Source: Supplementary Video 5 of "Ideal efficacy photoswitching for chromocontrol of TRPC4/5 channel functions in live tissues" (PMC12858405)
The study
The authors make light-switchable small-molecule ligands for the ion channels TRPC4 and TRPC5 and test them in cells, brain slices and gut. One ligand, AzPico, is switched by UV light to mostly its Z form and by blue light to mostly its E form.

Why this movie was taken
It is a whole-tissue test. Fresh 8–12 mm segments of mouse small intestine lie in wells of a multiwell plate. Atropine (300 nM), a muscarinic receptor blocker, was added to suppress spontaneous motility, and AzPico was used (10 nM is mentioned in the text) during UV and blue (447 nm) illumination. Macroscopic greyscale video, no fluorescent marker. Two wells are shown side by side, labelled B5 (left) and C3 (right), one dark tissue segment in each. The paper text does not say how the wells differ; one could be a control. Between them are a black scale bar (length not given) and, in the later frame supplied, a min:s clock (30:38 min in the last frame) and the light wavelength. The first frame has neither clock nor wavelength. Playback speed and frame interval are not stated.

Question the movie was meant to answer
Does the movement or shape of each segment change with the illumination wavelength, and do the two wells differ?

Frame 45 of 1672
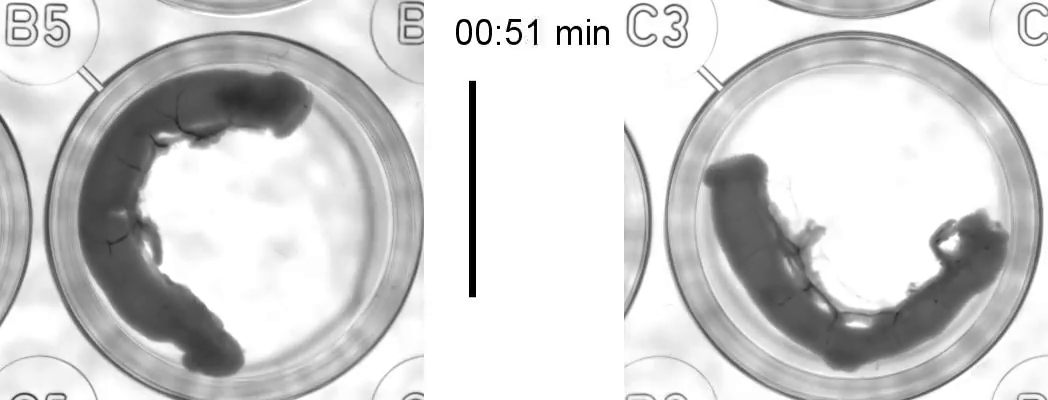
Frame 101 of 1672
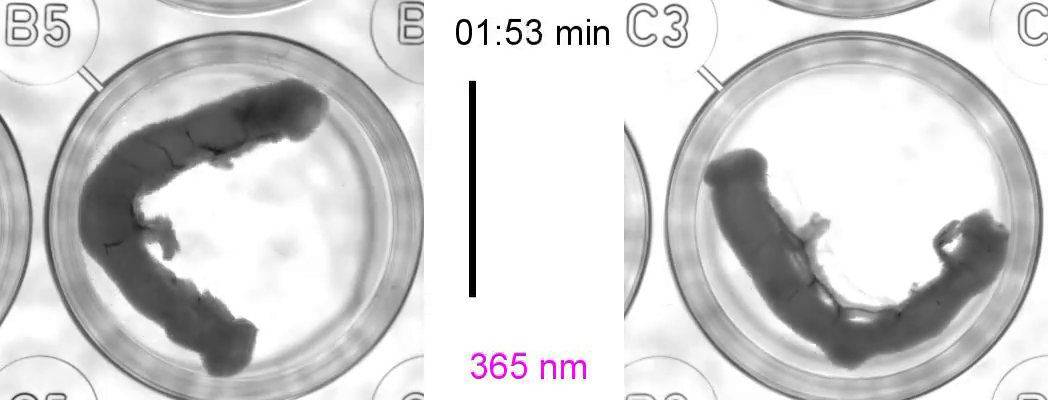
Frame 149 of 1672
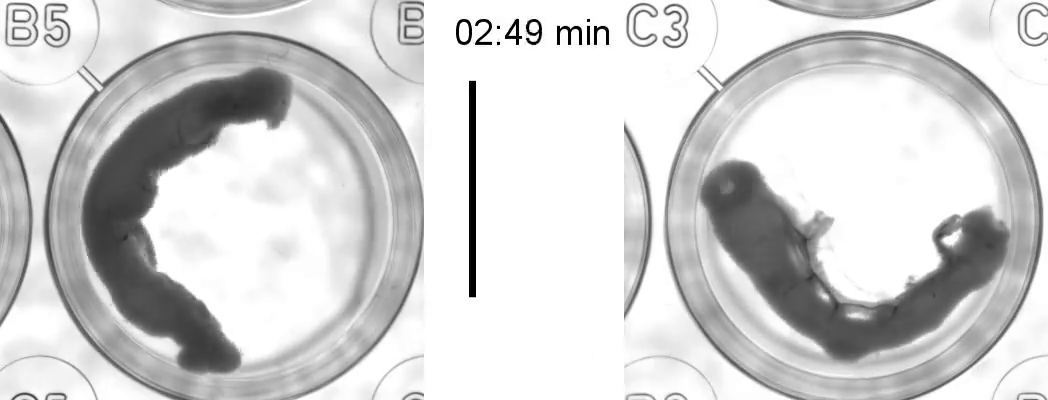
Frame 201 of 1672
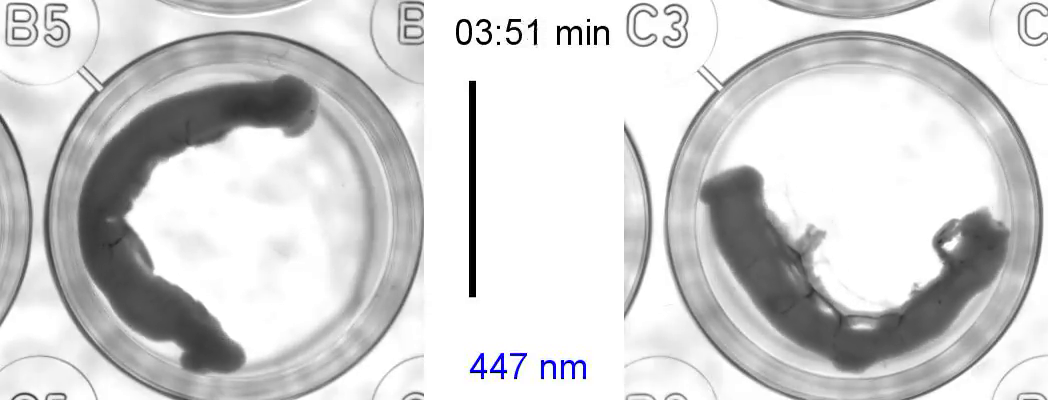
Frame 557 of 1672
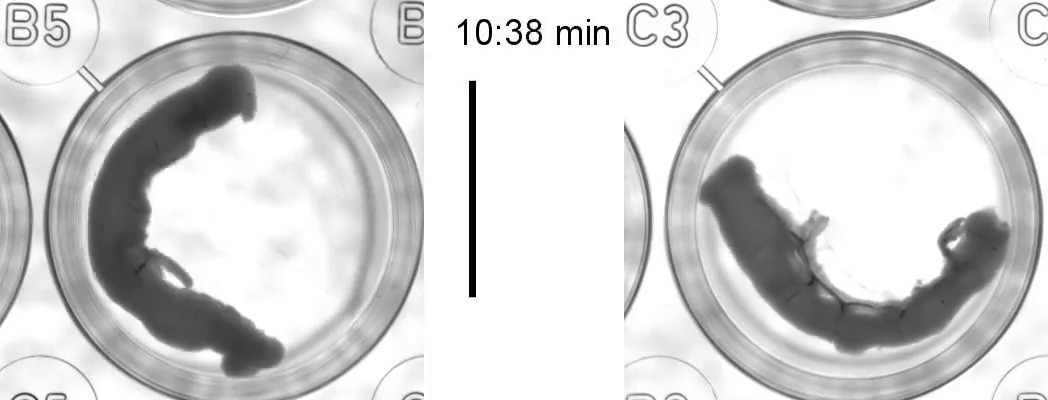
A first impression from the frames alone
Tissue was probably imaged only every ~3.45 s, so the 10-17 s bouts may be aliased slow waves. Every supplied clock value fits floor(frame/3) x about 3.45 s (45=0:51, 101=1:53, 789=15:07, 793=15:10, 1509=28:55, 1513=28:58, 1517=29:02, 1601=30:38). Each real image therefore seems to be shown about three times. This corrects my earlier 1.15 s sampling figure. In the kymograph, arm swings near frames 1113-1141 are stripes only about as wide as one such image, so whole swings can fall between exposures. At 3.45 s sampling, a real 1.24-1.30 s oscillation would appear as a 10-16 s rhythm, and about 1.23 s would appear as 17 s. These true periods lie inside the mouse slow-wave range cited in the notes (1.2-1.5 s). The apparent slow bouts could thus be undersampled slow-wave contractions, and the long 'rests' within a UV response could be sampling phase. A real slow clustering of contractions is equally open.

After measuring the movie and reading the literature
Slow sampling claim is a viewing-tool artefact
The apparent one-image-every-3.45-seconds step comes from our decoder keeping every third frame; the gut movie is stamped 1.15 seconds per frame, and no significant 10-17 second rhythm was found in either gut segment, although weak or brief ones could be missed.

The decisive test could not be run: two of every three movie frames are not decoded, so I cannot say directly whether the file repeats its images.

What can be said is that the first reader's evidence for a 3.45 s interval comes from our tools. Only every third frame is kept, and a request for frames 100-105 returns 100, 100, 103, 103, 103, 106. The clock runs at 1.15 s per file frame, with 544 of 557 readings matching exactly. The paper's 1 s bins and the apparent fineness of its traces (by eye) also speak against 3.45 s.

Part of the concern is sound. In 13 of 16 UV responses the gut's posture is nearly unrelated from one kept image to the next (autocorrelation below 0.3); three responses are smoother, up to 0.55. Contraction cycles are thus unresolved here, and 1.15 s would still miss rhythms faster than 2.3 s.

But no significant slow rhythm needs explaining in these two segments. None of 8 signals exceeds chance at 10-17 s (p 0.455-0.85), while an injected 13 s rhythm is found in 5 of 5 runs at full strength and 3 of 5 at half strength. Against this, single-response peaks fall in that range in 5 of 8 B5 and 4 of 8 C3 responses for the main shape component, which surrogates also produce. Short bouts may escape.

Aliasing remains possible in principle. At 1.15 s it needs a period of 1.235-1.295 s (or 1.035-1.075 s); at the 3.45 s viewed, further windows near 1.5, 2.0 and 2.7 s also serve. The one ring-muscle baseline measured, 1.78-1.87 s, is in none of them, but it is a different muscle layer at 37 C.

Are the quiet gaps real? This movie does not settle it. The image difference stays above three times rest in 9 of 16 responses and drops below in 7. Published traces fall to baseline between spikes, but I could not match them to B5 or C3. Light control is also imperfect in B5: it moved strongly without UV near 310 s, was active before the third UV pulse, and moved strongly near 910 s under blue.

Multi-second grouping of contractions is known: 7-15 s inhibitory patches that survive nerve block in mouse (PMC7817771).

One bookkeeping point: 200 frames between UV pulses are 230 s by the clock but 192-203 s by the figures' scale bars.

Verdict: the 3.45 s reading is a decoding artefact; coarse sampling near 1 s is an ordinary caveat.

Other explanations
1) Aliased slow wave as a 10-17 s rhythm (about 7%). Test needed: imaging at 10 Hz, or the dropped frames; not possible. At 1.15 s only true periods 1.235-1.295 or 1.035-1.075 s alias there; but at the 3.45 s actually viewed, 1.475-1.565, 1.92-2.08 and 2.57-2.865 s do too, so the decoded frames are more open to aliasing than the file. The one myography baseline I measured (33 peaks, 1.78-1.87 s) falls in none of these windows, but it is ring muscle at 37 C; the plate temperature is not stated.
2) 'Rests' as sampling phase (about 5%). Needs near-exact phase locking over many samples. In 9 of 16 UV responses the 3.45 s difference never fell below 3x the preceding rest (B5 5/8, C3 4/8); it did in 7 of 16, of which B5 responses 2 and 3 have a pre-UV baseline raised by unprompted movement. This does not test gaps shorter than 3.45 s.
3) True slow clustering (about 23%, open). One of six published atropine + AzPico traces shows roughly 7 s pulses after one UV pulse (by eye); a 7-15 s inhibitory rhythm exists in mouse intestine.
4) Triplicate frames in the file (about 7%, separate question): untested.

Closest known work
Nearest: PMC7817771 (opened, passages): mouse small intestine ex vivo, contractions at 36.7 cpm (31.7-43.8) with inhibitory patches at 4-8 cpm (7-15 s) that occur in TTX or lidocaine. Same: multi-second grouping of slow-wave contractions. Differs: perfused intestine, no AzPico, no light. PMC7494877 (opened, passages): amplitude modulation of intestinal contractions; no light control. PMC6209475 (opened, passages): human bowel MRI undersampled from 10 fps, motility index stable at 1 fps, names aliasing as a risk; human, slower rhythm. PMC12858405: source. Left as new: nothing biological; only a correction of the sampling claim and the clock/scale-bar mismatch.

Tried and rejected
Opening MOESM7 for undropped frames: not in the list. Raw mp4 in the sandbox: not found. The C3 motion trace of a check covered the clock area; redone with well limits. Matching B5 and C3 to published traces: no convincing match by eye, so published gaps cannot be assigned to these wells. Light-label edges: cannot separate triplets from unique frames. Single-step rises of 1.7-2.0 grey levels in both wells at once near frames 253 and 1252 are probably shared imaging glitches, not tested further. First submission said the difference stayed above 3x rest in 'most' UV responses; the count is 9 of 16, and this argument is now down-weighted.

